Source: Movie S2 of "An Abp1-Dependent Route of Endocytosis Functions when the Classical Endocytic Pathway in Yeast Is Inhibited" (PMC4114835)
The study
The authors use yeast genetics, dyes and live-cell fluorescence imaging to study how Saccharomyces cerevisiae takes up membrane lipid, fluid and cargo proteins by endocytosis, and which proteins and actin structures this needs.

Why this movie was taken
It compares a tagged endocytic protein with a membrane dye in the same living cell. The cells (strain KAY733) carry Sla1-GFP, a tagged endocytic adaptor protein, and are otherwise wild type; no actin drug is mentioned for this movie. They were incubated for 5 minutes with FM4-64FX, a lipophilic dye used to follow membrane internalisation, and then imaged. Green is taken to be Sla1-GFP and red FM4-64FX; the caption does not state the colours. Single merged panel showing a budded cell. Exposure was 0.5 s per fluorophore, one frame every 2 s, 60 frames, about 120 s in total; playback is one frame per 0.2 s. No clock is printed. Scale bar 2 µm.

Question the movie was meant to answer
Where and when do Sla1-GFP and FM4-64FX signals appear and move at the cell edge, and how do the two relate to each other in space and time?

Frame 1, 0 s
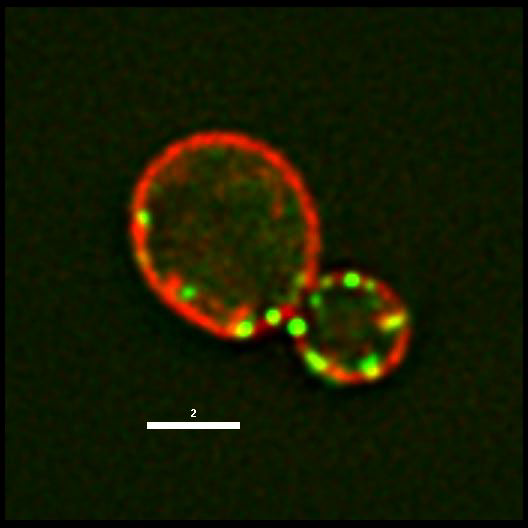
This budding yeast cell takes up membrane and cargo at small cortical patches. In earlier work, coat proteins including the adaptor Sla1 gather on the plasma membrane for roughly half a minute. Branched actin assembled by Arp2/3 then pushes the membrane inward against turgor, Sla1 moves in a fraction of a micrometre, and the coat comes apart around scission. Sla1-GFP therefore marks the site and its late coat stage. FM4-64FX inserts into the outer leaflet and can only get inside on internalised membrane, so the movie asks whether dye enters where and when Sla1 does.

Growth is polarised now: the bud, about 2.4 µm across, and the neck carry most of the Sla1 patches, while the larger mother has only a few, as expected where secretion and endocytosis are concentrated in the bud. FM4-64FX outlines both plasma membranes, and the interior is only faintly stained, so after five minutes little dye has reached bright internal compartments in this plane. Dye-rich membrane also protrudes inward at a few places, beside Sla1 patches in the mother near the neck and on the bud's far side. These may be invaginations, larger membrane folds or early endosomes against the cortex; one frame cannot separate them.

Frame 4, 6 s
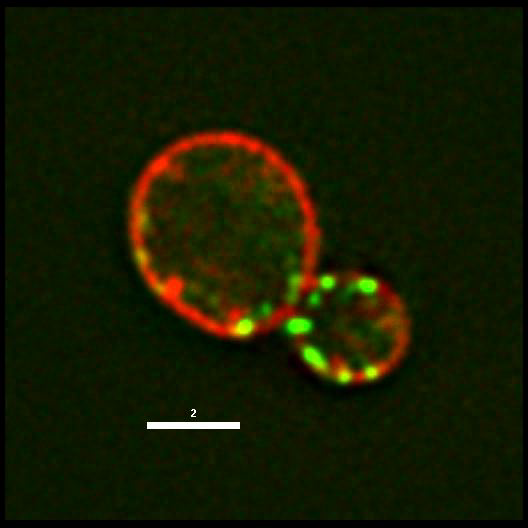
Individual endocytic sites are finishing while neighbours mature, so the patches run on independent clocks. In the mother beside the neck, one Sla1 patch holds its place on the membrane for about 4 s. By 6 s it has moved roughly 0.2 µm inward and dimmed, as expected if actin-driven invagination is followed by coat disassembly. The brightest patch on the bud's upper side follows the same course, while two neighbours brighten as they probably recruit more Sla1. A Sla1 spot already inside the mother cortex at 0 s fades out without a comparably bright dye spot.

FM4-64FX behaves differently. The two dye protrusions in the mother near the neck and along the adjacent cortex persist throughout, and the latter becomes rounder and brighter with no strong Sla1 on it. That favours a fold or cortical endosome over a single short-lived invagination, though Sla1 may have left earlier. On the bud's far side, Sla1 and dye fade together, so uptake there is possible, but movement out of focus is too.

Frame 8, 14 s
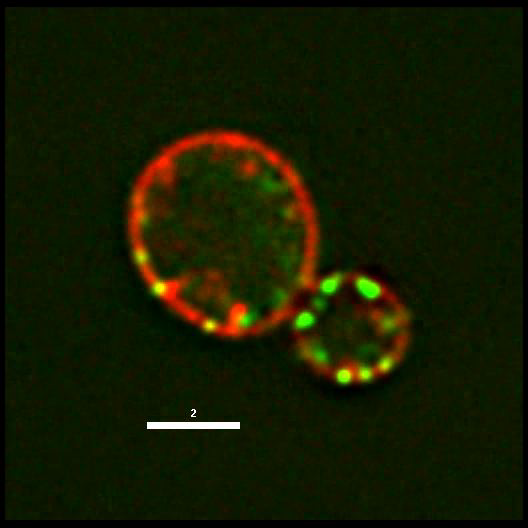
The mother's bright Sla1 patch, still on the plasma membrane at 6 s, now internalises: it moves about 0.2 µm inward by 10 s, pauses there, then begins to fade at 14 s. This fits actin-driven invagination followed by coat disassembly. A dye-rich projection extends inward beside it and remains bright as Sla1 starts to fade. That links the two in space, but the projection was there before Sla1 moved and is about 0.5 µm long, large for a single endocytic invagination even allowing for blur. Sla1 may be working on the side of a membrane fold or next to an early endosome, so dye entry here is not proven.

At the mother's other dye-rich bulge, Sla1 strengthens at the membrane edge from 8 s, after the bulge is established, so this patch cannot have started it. Another site assembles between the two. In the bud, the elongated patch near the neck fades while neighbours persist or brighten, so sites still turn over independently.

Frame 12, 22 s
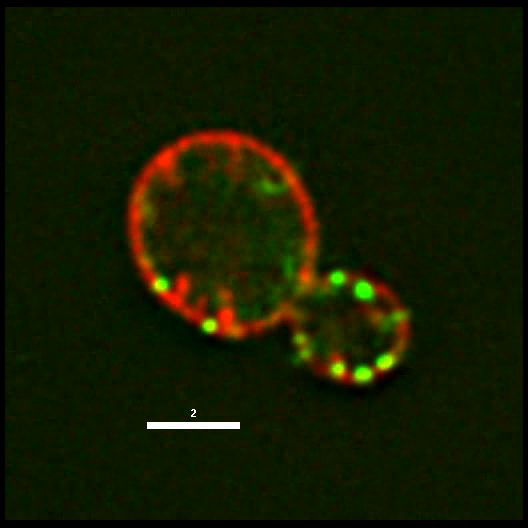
Dye-rich membrane keeps remodelling after Sla1 has gone or while Sla1 stays put, so the two follow different clocks. In the mother near the neck, the internalised Sla1 patch is lost by 16 s. The dye projection beside it then narrows and lengthens, with a separate spot lying beyond it at 20 s. That could be a tubule pinching or an endosome crossing the focal plane; either way, the dye outlives this coat.

At the other bulge, dye stretches inward and reshapes while Sla1 stays essentially at the membrane, so that patch's internalisation is not driving it. The site between the two gains Sla1, still maturing.

Coat turnover in the bud remains quick. The two patches flanking the neck each shift about 0.2–0.3 µm toward the neck opening and vanish, one by 18 s, the other by 20 s, consistent with invagination and uncoating. A new patch strengthens from 16 s beside the second. Neither disappearing patch leaves an obvious dye spot.

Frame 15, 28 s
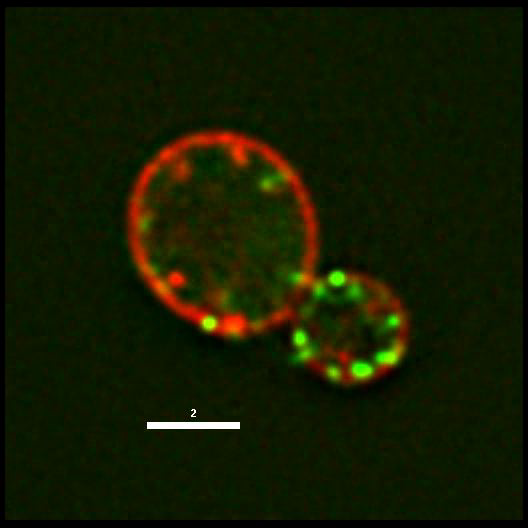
The dye structures are now behaving like mobile compartments more than fixed folds, and at one of them coat and dye change together. At the mother's bulge farther from the neck, FM4-64FX separates into a compact spot about 0.3–0.4 µm inside the membrane by 24 s and stays bright to 28 s. Over the same 20–24 s the adjacent Sla1 patch steps about 0.15 µm inward, then mostly fades by 28 s, a course consistent with invagination and uncoating. Uptake here is plausible, but the dye bulge came before this coat, and the spot resolved before the coat came apart. It is probably an early endosome, perhaps filled at an earlier site, though a connection out of plane is possible. The bulge nearer the neck also shows a separate inner piece at 26 s that fades by 28 s, while Sla1 beside it stays on the membrane.

The bud offers a similarly close match: one Sla1 patch dims sharply by 24 s as a dye spot resolves just inside it. Dye already lay there at 22 s, so this suggests uptake without proving it. Another bud patch shifts about 0.2 µm and dims without leaving dye, while Sla1 builds on both sides of the neck.

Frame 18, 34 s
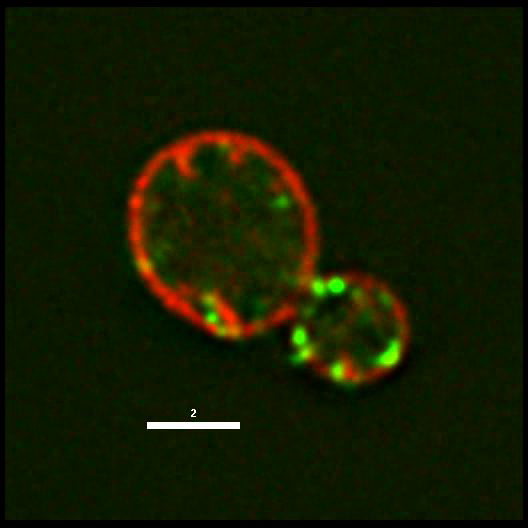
Membrane and coat come closest together in the mother near the neck. From 30 s the adjacent dye bulge extends inward, and by 34 s it is a strand about 0.9 µm long. The Sla1 patch beside it leaves the plasma membrane, moving only about 0.1 µm and dimming by 34 s, so it is probably invaginating between strand and cortex. A spot carrying both Sla1 and dye sharpens deeper inside at 32 s, then weakens at the strand's tip. It could be a newly internalised, still partly coated vesicle, or an out-of-plane patch overlapping an endosome.

Elsewhere, the compact dye spot I called a probable endosome returns to the cortex and merges with it by 34 s, so it may never have detached. On the mother's far side, another dye spot becomes a stalk joined to the plasma membrane without strong Sla1, again suggesting folds or tubules.

In the bud, one bright patch shifts about 0.2 µm inward, dims by 30 s and is lost. Dye nearby was already present at 28 s.

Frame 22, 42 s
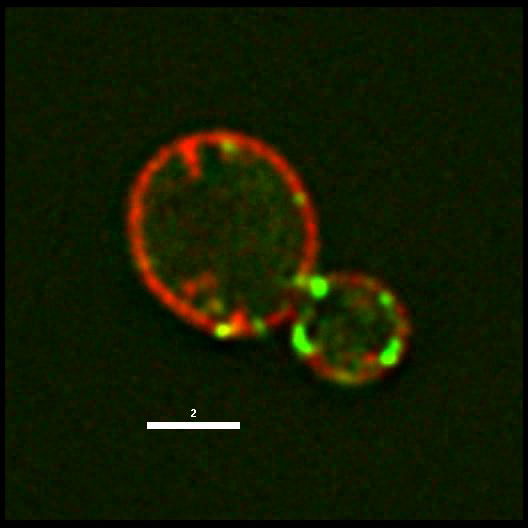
Sites keep recruiting Sla1 beside dye-rich membrane that already exists. In the mother near the neck, the long strand shortens to a bulge by 36 s while the Sla1 patch beside it fades. A second patch at the bulge's base strengthens through 42 s without leaving the plasma membrane. Just inside it, a mixed Sla1–dye spot lies deeper at 42 s than at 40 s, with less Sla1. This could be an uncoating vesicle, though its origin is not resolved.

The bulge farther from the neck again yields a separate inner piece by 40 s, without strong Sla1. Together with its earlier return to the cortex, this suggests a tubule or endosome moving through focus. The far-side stalk also persists without a coat.

In the bud, a patch with dye just inside it shifts inward at 38 s and is lost by 40 s, a plausible uptake event, but the dye came first. Of the two patches beside the neck, one disappears by 40 s and the other stays. Weak new patches appear on both cells.

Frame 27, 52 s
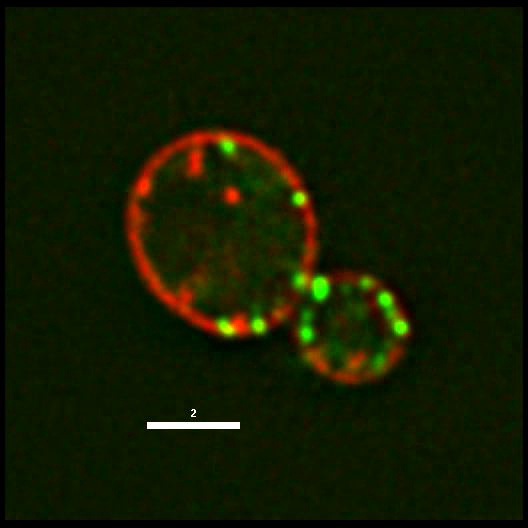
A dye-filled compartment now lies free inside the mother, the clearest sign yet that internalised membrane travels without Sla1. The far-side stalk has a bright tip at 48 s. At 50 s the stalk is shorter and a compact FM4-64FX spot sits about 0.5 µm beyond where that tip was, then moves roughly 0.4 µm more by 52 s. It probably detached from the stalk, though an endosome entering focus would look similar. The nearest Sla1 patch stays at the plasma membrane and strengthens, so its uncoating did not release this spot.

Elsewhere the mother is mostly assembling coats: patches on the neck-facing side and beside the basal bulge gain Sla1 without moving inward. The older patch at that bulge holds until 50 s, then dims slightly.

The bud's large far-side patch breaks into weaker spots just inside the cortex by 48 s and mostly fades, consistent with several sites internalising together. Dye lay beside it beforehand. The elongated patch on the neck-facing side also shrinks and shifts inward, while distal neighbours brighten.

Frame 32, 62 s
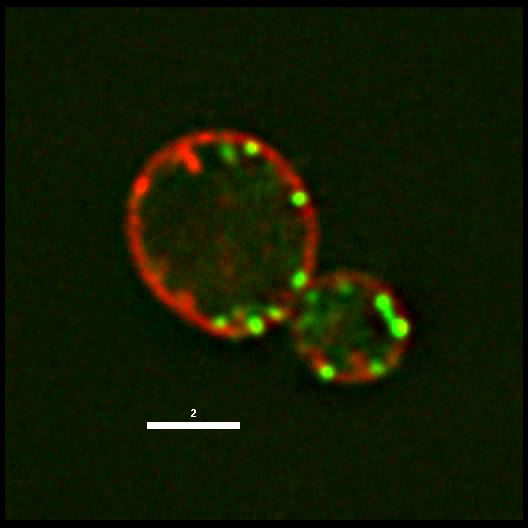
Several coats reach their actin-driven stage together while replacements assemble. The bud's brightest patch, beside the neck, holds until 54 s, shrinks, then shifts inward and breaks into weak spots by 60 s. Its neck-side neighbours fade over the same period. None leaves a clear dye spot, as expected if each vesicle carries too little FM4-64FX to resolve. In the mother, the far-side patch leaves the membrane after 56 s, moves about 0.2 µm inward and dims, again without dye.

The free dye compartment is gone by 54 s, probably out of focus, so its detachment remains unproven. The stalk near it persists, tilting and thickening without Sla1.

At the basal bulge, dye extends inward at 54–58 s as a short stalk with a rounded tip about 0.4 µm inside the cortex, between two Sla1 patches that stay at the membrane. It weakens by 60 s, and the flanking coat farther from the neck dims and moves slightly inward by 62 s, after the dye had extended. A faint mixed spot inside could be uptake or the bulge's remnant.

A new Sla1 patch brightens while travelling about 0.6 µm along the far-side cortex at 54–60 s, unusual for a fixed coat and possibly one followed along curved membrane through the focal plane. It stops beside the departing coat. Another patch strengthens low on the bud; the mother's neck-facing patch stays put throughout, probably still maturing.

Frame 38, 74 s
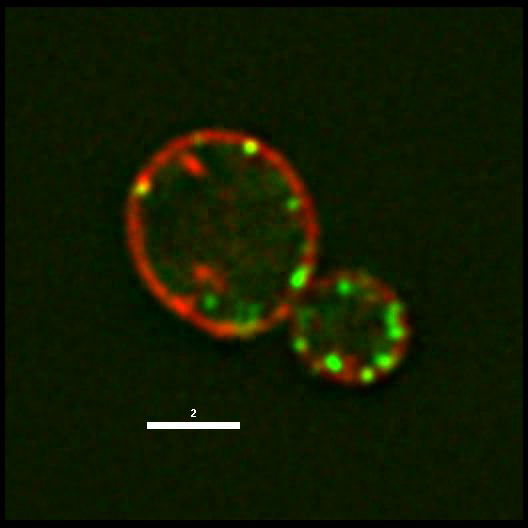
The mother's neck-facing site now gives the cleanest uptake sequence so far, on membrane with no dye bulge. Its Sla1 patch, on the plasma membrane through 66 s, starts inward around 68 s, moves about 0.2 µm and is faint by 74 s, some 30 s after it appeared. This fits actin-driven invagination and uncoating. No dye spot follows, so a single vesicle's FM4-64FX is probably too weak to resolve.

At the basal cortex, flanking coats draw inward as short streaks and mostly fade over 66–72 s. A dye compartment appears deeper inside at 72 s and brightens by 74 s, with a separate Sla1 spot between it and the cortex. It could be an endosome receiving vesicles, but may have just entered focus.

The far-side stalk becomes an isolated rod at 68 s without Sla1 but abuts the cortex again around 70–72 s, so detachment is not settled. Nearby, Sla1 strengthens from 72 s at an already dye-rich cortical site.

In the bud, the bright distal pair internalises and fades sequentially. The low patch moves inward about 0.2 µm by 74 s beside a dye-rich bulge about twice as bright as the rest of the bud's rim, and new coats assemble.

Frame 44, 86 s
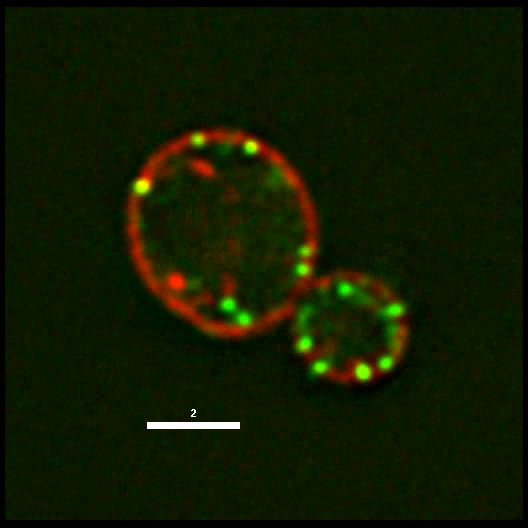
Endocytic sites keep completing cleanly in the bud, while the mother's basal region shows coat and dye close together well inside the cell. The bud's low Sla1 patch moves about 0.3 µm further inward by 76 s, dims at 78 s and is gone by 80 s, fitting invagination and uncoating. The dye-rich bulge beside it stays at the cortex and no separate dye spot follows. A neighbouring coat assembles over the next few seconds.

In the mother's basal region, the deep dye compartment weakens; at 78 s dye forms a strand reaching the cortex, so it may not have been detached. A bright Sla1 spot then appears about 0.5 µm inside the membrane at 80 s, lies nearer the cortex at 82 s, and is joined by another at 84 s, with dye just beyond the deeper one. The deeper spot shifts about 0.3 µm neckward by 86 s. This persistence with movement is unlike a freshly uncoating vesicle or a fixed fold; coats on mobile membrane, or several patches passing through focus, would fit. A compact dye spot nearby at 86 s lacks strong Sla1.

Meanwhile the rod touches the cortex again at 82 s, then drifts inward without Sla1 and lies clear by 86 s, and two far-side coats strengthen without internalising. Near the neck, the elongated patch loses its neckward part, as if it comprised two sites.

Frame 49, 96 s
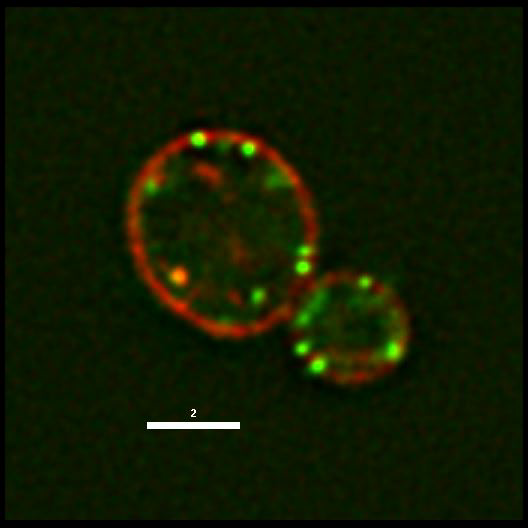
Sla1 and FM4-64FX now share one compact structure inside the mother, the closest overlap so far. In the basal region toward the far side, the dye spot touches the cortex at 88 s. Sla1 appears on its cortical side by 92 s, then moves roughly 0.3 µm inward and coincides with the dye at 96 s. This could be a partly coated vesicle docking with an early endosome, but the dye was there first and projection overlap would look the same.

The far-side cortical patch holds until 90 s, then moves about 0.2 µm inward and dims by 96 s beside dye, a plausible uptake event. The nearby rod drifts to about 0.7–0.9 µm inside with no dye bridge to the cortex, the best support so far that this membrane has detached, again without Sla1.

Nearer the neck, the basal pair briefly forms a streak; the outer coat fades by 92 s, while an inner Sla1 spot travels about 0.6 µm neckward between 86 and 96 s, so it is mobile unless replaced.

In the bud, Sla1 forms a streak about 0.9 µm long across the neck opening from 90 s, probably coats on the neck's membrane ring above or below this plane. Low patches disappear after 90 s and an inner dye arc shows by 96 s, possibly a fold or endosome. The mother's neck patches stay put.

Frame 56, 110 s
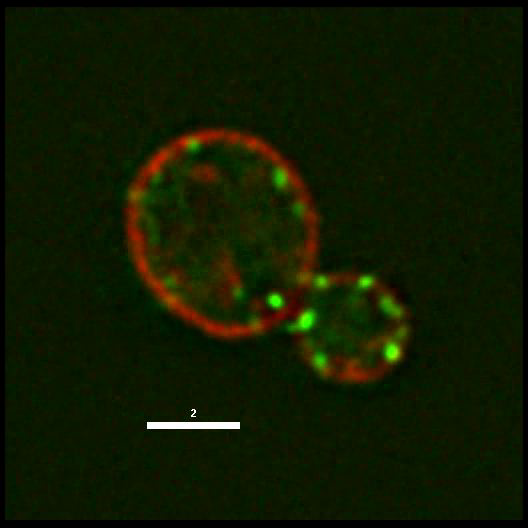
The mother's Sla1 and FM4-64FX structure does more than meet once: the signals separate and then coincide again, so a shared or tethered structure becomes more likely than a single chance overlap. By 98 s the dye lies about 0.4 µm deeper than Sla1; at 100 s it is on the cortical side, about 0.2 µm away. At 102–104 s they lie within 0.1 µm of each other near the cortex, with Sla1 brighter than before, and the dye is weak by 106 s. Sequential exposures of one fast-moving object would give such reversing gaps, so a partly coated vesicle or endosome remains possible, as do two neighbouring structures.

The far-side coats instead finish cleanly. One starts inward by 100 s and is barely visible, about 0.3 µm deeper, at 104 s; its neighbour dims and moves slightly inward over 106–110 s. The pair near the neck is mostly gone by 104 s. No clear dye spot follows any of them, while a neck-facing coat condenses and brightens.

The mother's deep Sla1 spot brightens, persists and drifts neckward, unlike an uncoating vesicle; it probably sits on a moving membrane fold or compartment. In the bud, the Sla1 streak across the neck fades after 104 s, and an inner Sla1 spot brightens and reaches the neck cortex by 108 s, opposite to internalisation, perhaps a patch moving along membrane outside this plane.

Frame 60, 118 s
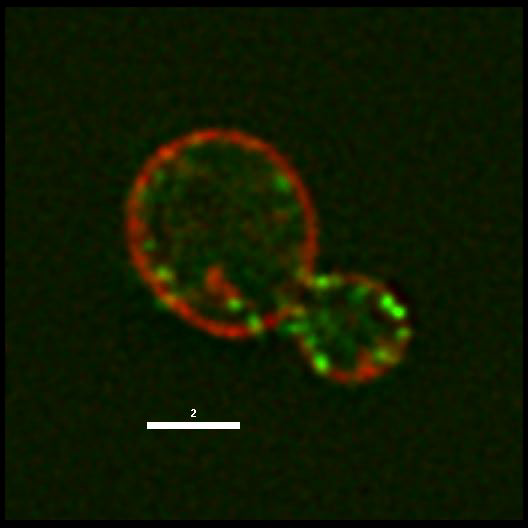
Coats finish across the neck and bud as the movie closes. The neck cortex's bright Sla1 patch splits at 112 s; one part moves about 0.4 µm across the neck opening by 114 s and is gone by 116 s. That could be invagination from the neck rim followed by uncoating, or a patch on the neck's membrane ring outside this plane. A patch on the bud's flank beyond the neck dims from 116 s while shifting about 0.2 µm inward. Neither leaves clear dye. The distal patch dims and shifts inward over 116–118 s beside FM4-64FX already there at 110 s, so uptake there is only plausible.

The mother's deep Sla1 spot, which has drifted about 1 µm neckward since 86 s, vanishes within about 4 s. Abrupt loss fits uncoating or leaving focus; the steady drift still argues against an ordinary fixed patch, and its identity stays open.

Farther inside, the dye compartment brightens to 114 s and elongates, with Sla1 at its cortex-facing tip throughout. That suggests contact with a coated structure, but projection overlap remains possible. New cortical coats strengthen near the neck, so turnover continues.

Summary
Budding yeast internalises membrane at cortical sites where coat proteins such as Sla1 gather before, as known from other work, Arp2/3-driven actin bends the membrane inward. Here the sites ran on independent clocks, most densely in the bud and around the neck, with fewer in the mother. Many Sla1 patches stayed on the plasma membrane, moved about 0.2–0.3 µm inward and faded within a few seconds, consistent with invagination and uncoating. Examples are the mother's neck-facing site (68–74 s), the bud's low patch (74–80 s) and the mother's far-side patches (100–110 s). Six mother patches seen from appearance to loss lasted about 22–48 s, most near 30 s, in line with a reported 36 ± 7 s (PMC4775215). New coats kept assembling. A few Sla1 structures were mobile: one drifted about 1 µm inside the mother (86–112 s).

FM4-64FX labelled the plasma membrane throughout and also filled larger protrusions, strands and spots that often outlived nearby coats. One strand reached about 0.9 µm at 34 s. A far-side stalk present by 34 s was briefly isolated at 68 s, touched the cortex again up to 82 s, and lay 0.7–0.9 µm inside by 94–96 s, without strong Sla1. Some spots returned to the cortex, so folds, tubules and early endosomes could not be fully separated.

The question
Partly answered. Sla1 appears as short-lived cortical patches that move inward and fade; FM4-64FX forms a continuous outline plus longer-lived inward structures. The two are often adjacent, especially in the mother near the neck (0–42 s), but seldom in step. Dye usually preceded Sla1 or persisted after it (14–28 s), stalks and spots moved without strong Sla1 (48–96 s), and clean Sla1 internalisations left no clear dye spot (68–74, 100–110 s). There were closer matches: a Sla1 patch stepped inward as a dye spot resolved beside it (20–24 s), and one pair overlapped at 96 s, separated at 98–100 s and coincided again at 102–104 s. Loose association is therefore supported, but one-to-one uptake is neither shown nor excluded: vesicle dye may be too faint, the dye outline lost about 45% of its brightness, probably mostly by bleaching, exposures were probably sequential, and only one plane was imaged.

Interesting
1. Long dye-filled stalks and strands lack a strong Sla1 coat (34, 48–96 s). They could be plasma-membrane folds, tubules, or a route needing little Sla1. Their presence is clear, their identity uncertain. In other fungi, FM4-64-type dyes mark large plasma-membrane invaginations easily mistaken for endosomes (PMC9781077). Fast 3D imaging, correlative electron microscopy, and a test in *sla1Δ* or Arp2/3-inhibited cells would separate these.

2. The longest dye structures are in the mother, although Sla1 is densest in the bud, where dye-rich bulges also form, notably low on the bud (50–88 s). Large membrane remodelling may not scale with coated-site number, or bud compartments may be harder to resolve. Confidence is low from one cell; counting both per membrane area across many cells and bud sizes would test it.

3. Sla1 repeatedly meets dye compartments inside the mother: one pair at 96 and 102–104 s, and Sla1 at the cortex-facing tip of a deep, elongating compartment (110–118 s). This could mark coated vesicles meeting an endosome, or cortical patches in projection. Confidence is low; simultaneous two-colour 3D imaging with Abp1 and an endosomal marker would decide.

